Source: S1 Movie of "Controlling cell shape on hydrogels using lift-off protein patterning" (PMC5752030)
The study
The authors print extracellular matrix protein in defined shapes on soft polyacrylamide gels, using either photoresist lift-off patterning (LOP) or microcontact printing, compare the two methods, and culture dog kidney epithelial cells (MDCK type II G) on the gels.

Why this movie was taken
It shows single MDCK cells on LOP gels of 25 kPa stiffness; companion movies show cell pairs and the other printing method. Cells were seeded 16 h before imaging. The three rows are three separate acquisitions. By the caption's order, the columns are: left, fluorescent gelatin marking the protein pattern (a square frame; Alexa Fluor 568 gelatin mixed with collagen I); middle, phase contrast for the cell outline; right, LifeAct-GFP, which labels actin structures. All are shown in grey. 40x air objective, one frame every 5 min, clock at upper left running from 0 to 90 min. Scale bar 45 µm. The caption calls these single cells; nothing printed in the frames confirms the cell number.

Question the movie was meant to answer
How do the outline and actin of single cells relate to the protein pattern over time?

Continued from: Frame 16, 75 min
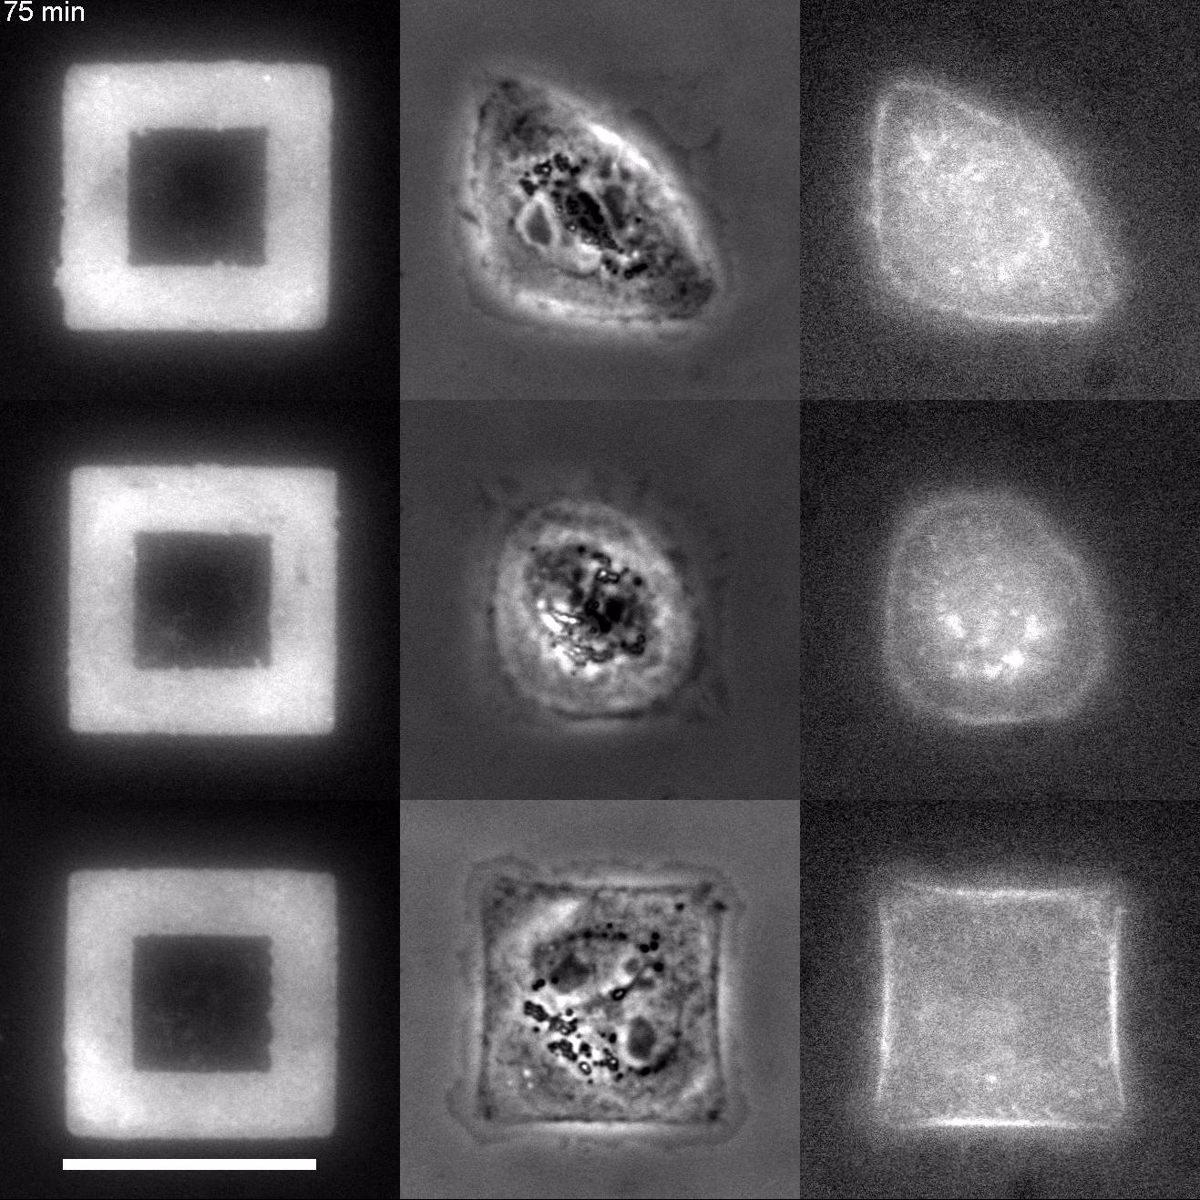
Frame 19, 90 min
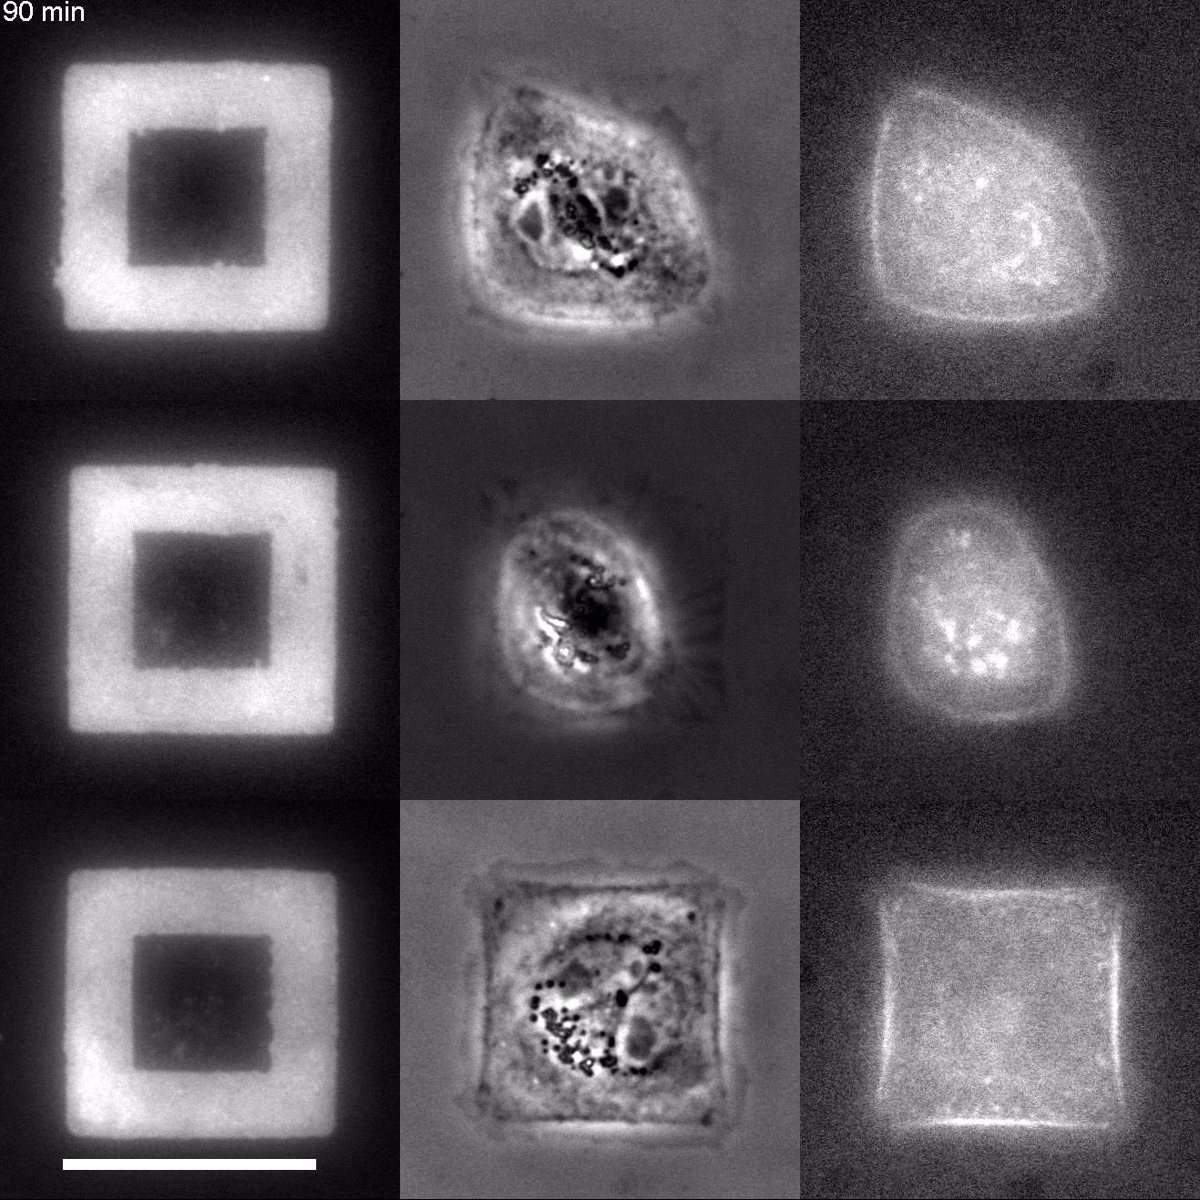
The middle cell is still withdrawing, now faster and mainly on one side. Between 80 and 90 min its footprint shrinks by about 25 µm² per minute, nearly three times its earlier average. One flank retreats and becomes phase-bright as the body thickens, while the opposite flank hardly moves, so the round outline becomes oval. Fine radial strands now span the vacated protein, supporting retraction fibres over residual lamella: membrane tethers probably held by remaining adhesions. More LifeAct clusters appear inside, with no strong peripheral cable. An accelerating release fits spreading loss of adhesion, and mitotic entry remains unproven.

The top cell keeps filling the corner that was bare at the start, more slowly, and a continuous, gently curved actin rim now lines the two sides around it. At the same time both held ends draw back and become blunter, and the flank across the initially rounded corner bulges outward again. Inner actin patches brighten near one end. Its area stays almost constant, so gain on some sides is matched by withdrawal at its two anchored ends, and its straight edges bend as those ends let go.

The bottom cell keeps its four-cornered cables even as its inner ridge spreads and softens. One cable grows somewhat fainter without moving, so the frame still holds. The protein limits where these cells spread, but holding its full shape probably depends on each cell's adhesion and contractility.

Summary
These MDCK cells hold their shape, probably, by anchoring contractile actin bundles to printed protein while thin lamellipodia test the margin. All three start spread across the frame's protein-poor centre, with LifeAct cables a few µm inside the outer protein border.

The bottom cell keeps four corners for 90 min. Its slightly inward-bowed cables stay in place while its fringe and inner thickness fluctuate, although one cable grows fainter late.

The middle cell starts with three corners. Its other corners round from about 25 min, and its body withdraws from all four by 60 min. Withdrawal speeds up after 80 min, and by 90 min it is a small oval, about half its starting area, trailing retraction fibres, with LifeAct clustered inside.

The top cell loses about a fifth of its area by 45 min, as its initially rounded side retreats, and becomes a lens between two held corners. A straight LifeAct edge forms along that retreating side at 45 min. From 55 min the cell fills the corner that was bare at 0 min, while both held corners draw back. Its area stays near 1,600 µm², so it relocates without net respreading.

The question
The movie answers this partly. The pattern limits spreading: thick bodies and cables stay within the outer border, with only thin fringe near it or up to about 3 µm past it. It does not fix shape. The bottom cell matches the square throughout (0–90 min), whereas the top cell changes which corners it fills (0, 45, 75–90 min) and the middle cell leaves all corners (0, 45, 90 min). Straight or slightly inward-bowed cables accompany most held corners, and weak, curved peripheral actin accompanies most released ones; the straight edge across the top cell's retreating side at 45 min is an exception. Whether cable loss causes release or follows it is unresolved. Three cells, some possibly binucleate, cannot give frequencies or compare printing methods.

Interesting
1. The top cell exchanges corners at constant area, filling one while withdrawing from others. Protrusion and retraction may be coupled through membrane tension, which acts as a long-range inhibitor of protrusion in neutrophils (PMC4900667), or through a limited actomyosin supply. The exchange is clear, the coupling speculative. Imaging myosin and paxillin with traction forces, then locally activating Rac or Rho, would test it.

2. The middle cell gathers inner LifeAct clusters as its peripheral cables fade. Actin may be redistributing into cortical folds or contractile foci, although a thicker body also gathers more out-of-focus signal. I am confident of the clusters but not their identity. Nucleoli still visible at 60 min argue against mitosis as the start of rounding. In HeLa cells both mitosis and partial detachment leave retraction fibres (PMC10165398), so fibres alone cannot decide. Confocal stacks with myosin and membrane markers would help; a DNA marker and longer imaging would test mitotic entry, detachment or death.

3. The top and bottom cells each show two nucleus-like areas, and the middle cell probably does too, without an actin-marked junction between them. The companion movie of cell pairs on the same kind of gel shows a bright LifeAct line between its nuclei, so these are probably single binucleate cells, which could favour spreading over such a large frame. Confidence is moderate for two nuclei, low for the consequence. DNA, E-cadherin and ZO-1 staining, then comparison with mononucleate cells, would test this.

